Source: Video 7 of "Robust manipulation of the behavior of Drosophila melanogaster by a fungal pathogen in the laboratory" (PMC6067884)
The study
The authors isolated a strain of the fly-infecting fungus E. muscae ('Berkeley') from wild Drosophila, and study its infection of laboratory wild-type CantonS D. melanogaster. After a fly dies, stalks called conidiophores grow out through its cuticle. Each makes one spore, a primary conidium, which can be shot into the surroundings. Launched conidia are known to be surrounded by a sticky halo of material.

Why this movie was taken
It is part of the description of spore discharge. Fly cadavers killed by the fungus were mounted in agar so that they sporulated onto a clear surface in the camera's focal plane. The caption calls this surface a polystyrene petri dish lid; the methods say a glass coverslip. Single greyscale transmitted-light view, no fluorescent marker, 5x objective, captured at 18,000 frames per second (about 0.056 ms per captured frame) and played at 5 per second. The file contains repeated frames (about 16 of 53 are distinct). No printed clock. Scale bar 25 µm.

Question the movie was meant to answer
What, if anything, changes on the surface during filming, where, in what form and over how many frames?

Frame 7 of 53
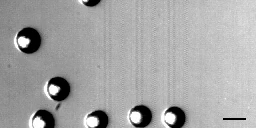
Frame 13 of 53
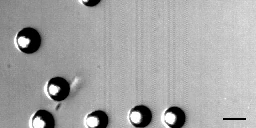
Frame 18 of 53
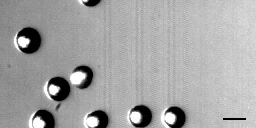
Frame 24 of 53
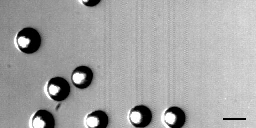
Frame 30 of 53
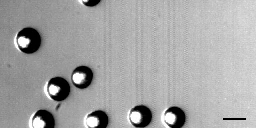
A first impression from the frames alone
Spore and any outline-forming fluid arrive together; nothing is added afterwards. Seen: empty surface, then a faint smear for one captured frame, then a full-size body (about 25 µm) in the next. The outline never grows, and no film, satellite or second pulse follows for about 0.28 ms. Known: halo cytoplasm is ejected with the spore. Inference: the sticky coat travels on the conidium, or within about one captured frame of it, so the spore is glued at first contact instead of secreting adhesive later. This bears most directly on how the halo forms. The halo itself is never resolved, and this is one landing.

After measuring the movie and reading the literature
Landing fungal spore: streak, then body, then stillness
In one filmed landing, a fungal spore shot from a dead fly appears within one or two camera frames, alters for one more frame and then stays still for about a fifth of a millisecond, but the film is too coarse to show whether the sticky halo came with it, as the authors concluded.

The claim that the sticky coat travels on the conidium cannot be tested in this movie: the halo is never resolved, nothing marks the fluid, and there is one landing in one movie. What follows is limited to that landing.

When a fly killed by Entomophthora muscae sheds spores, each conidium is shot off its stalk and ends up in a halo. The old question is whether the halo is stalk fluid fired with the spore or material spilled on impact.

The landing is real. The file holds nine captured images. Two are bare. In the third an oblique smear appears, and subtraction extends it as a faint track from the lower left aimed at the landing point. In the fourth the body is there at full size. The smear is best read as the spore's own motion trail, an inference.

'Nothing is added afterwards' needs narrowing. Between the fourth and fifth images an arrival-side patch darkens by 91 grey levels and, by one threshold, the filled outline grows 3%; by another it shrinks 3%. Half of that patch, 70 of 138 pixels, was brighter than either the background or the final body, so a simple partial exposure does not explain it. A tilting or unfocused spore, a wobbling wet surface, or a late fluid tail could. Only the last four intervals, about 0.22 ms, are still, and that stillness is limited twice: weak features go undetected, and the codec repeats many pixels exactly. The slight near-body excess in frame 24 sits mainly in the fuzzy edge that older deposits share.

The launch movie gives a time scale. In its one launch a thin jet follows the spore streak by one captured image, with a trace in the next, within about 37 µs. This supports fluid leaving with the spore, but it is shorter than one landing frame, so the landing movie would not separate spore from tail. Rupture at impact, the rival named in the 2021 review, would also fit inside one frame. The movie is compatible with co-delivery and does not demonstrate it.

The source paper already states that conidia and halo 'land concurrently', supporting the cannon mechanism, and Fig. 3D prints these frames. Its halo is shown only on a separate stained spore, nearly twice the width of the conidium, unlike the single discs seen here. The review, the nearest other paper opened, repeats the conclusion. What is left is a caution about the footage and one unexplained settling step. Interest is low.

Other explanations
1. Halo made by membrane rupture at impact (Eilenberg 1986, as described in PMC8588673). For: would fit within one frame and give the same images; not excluded. Against: the Video 6 jet. About 0.1-0.15 as main source.
2. The frame-18 lobe. (a) Part exposure or smearing of the final body: tested, and it fails in 70 of 138 patch pixels; about 0.15. (b) Body still tilting, moving or out of focus with a different highlight: fits, since the deposits' fixed highlight is on the same side; about 0.45. (c) Wet-surface deformation or a late fluid tail: fits side and duration; about 0.4. (b) and (c) cannot be separated without a side view or dye.
3. Thin halo film present or spreading unseen: below detection, and older deposits show no ring either. Not excluded.
4. Smear is a codec artefact: oblique, tapering, far above noise, aligned with the landing and printed in Fig. 3D. Below 0.05.
5. Later stillness is partly codec copying: 36-77% of near-body pixels are exactly unchanged per step. Cannot be excluded for faint changes; large ones (such as frame 24) do come through.

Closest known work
PMC6067884 (source; passages and Fig. 3 opened): same event and same claim; left over is the resolution limit and the one-step change.
PMC8588673 (passages opened): says high-speed video showed the halo lands concurrently and so is co-ejected, citing the source; names the impact-rupture rival and de Ruiter 2019 (not found in the searches, not opened).
PMC2528943 (passages opened): launches in four other fungi, with sap embedding spores or trailing behind; no landings in the passages read.
Left as new: nothing on halo formation; only an unexplained settling step in one landing.

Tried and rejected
Smear as a faint stationary copy of the final body: correlation only 0.28 with frame 18 and 0.24 with frame 24. Frame-18 lobe as simple partial exposure or smeared final image: fails; my earlier preference for this was wrong. Dark skirt to the right of the new body as a halo: older deposits have a similar or stronger skirt. Late satellite or spreading ring: none above noise, within the stated detection and codec limits. Video 8 as a slow control: no usable event.

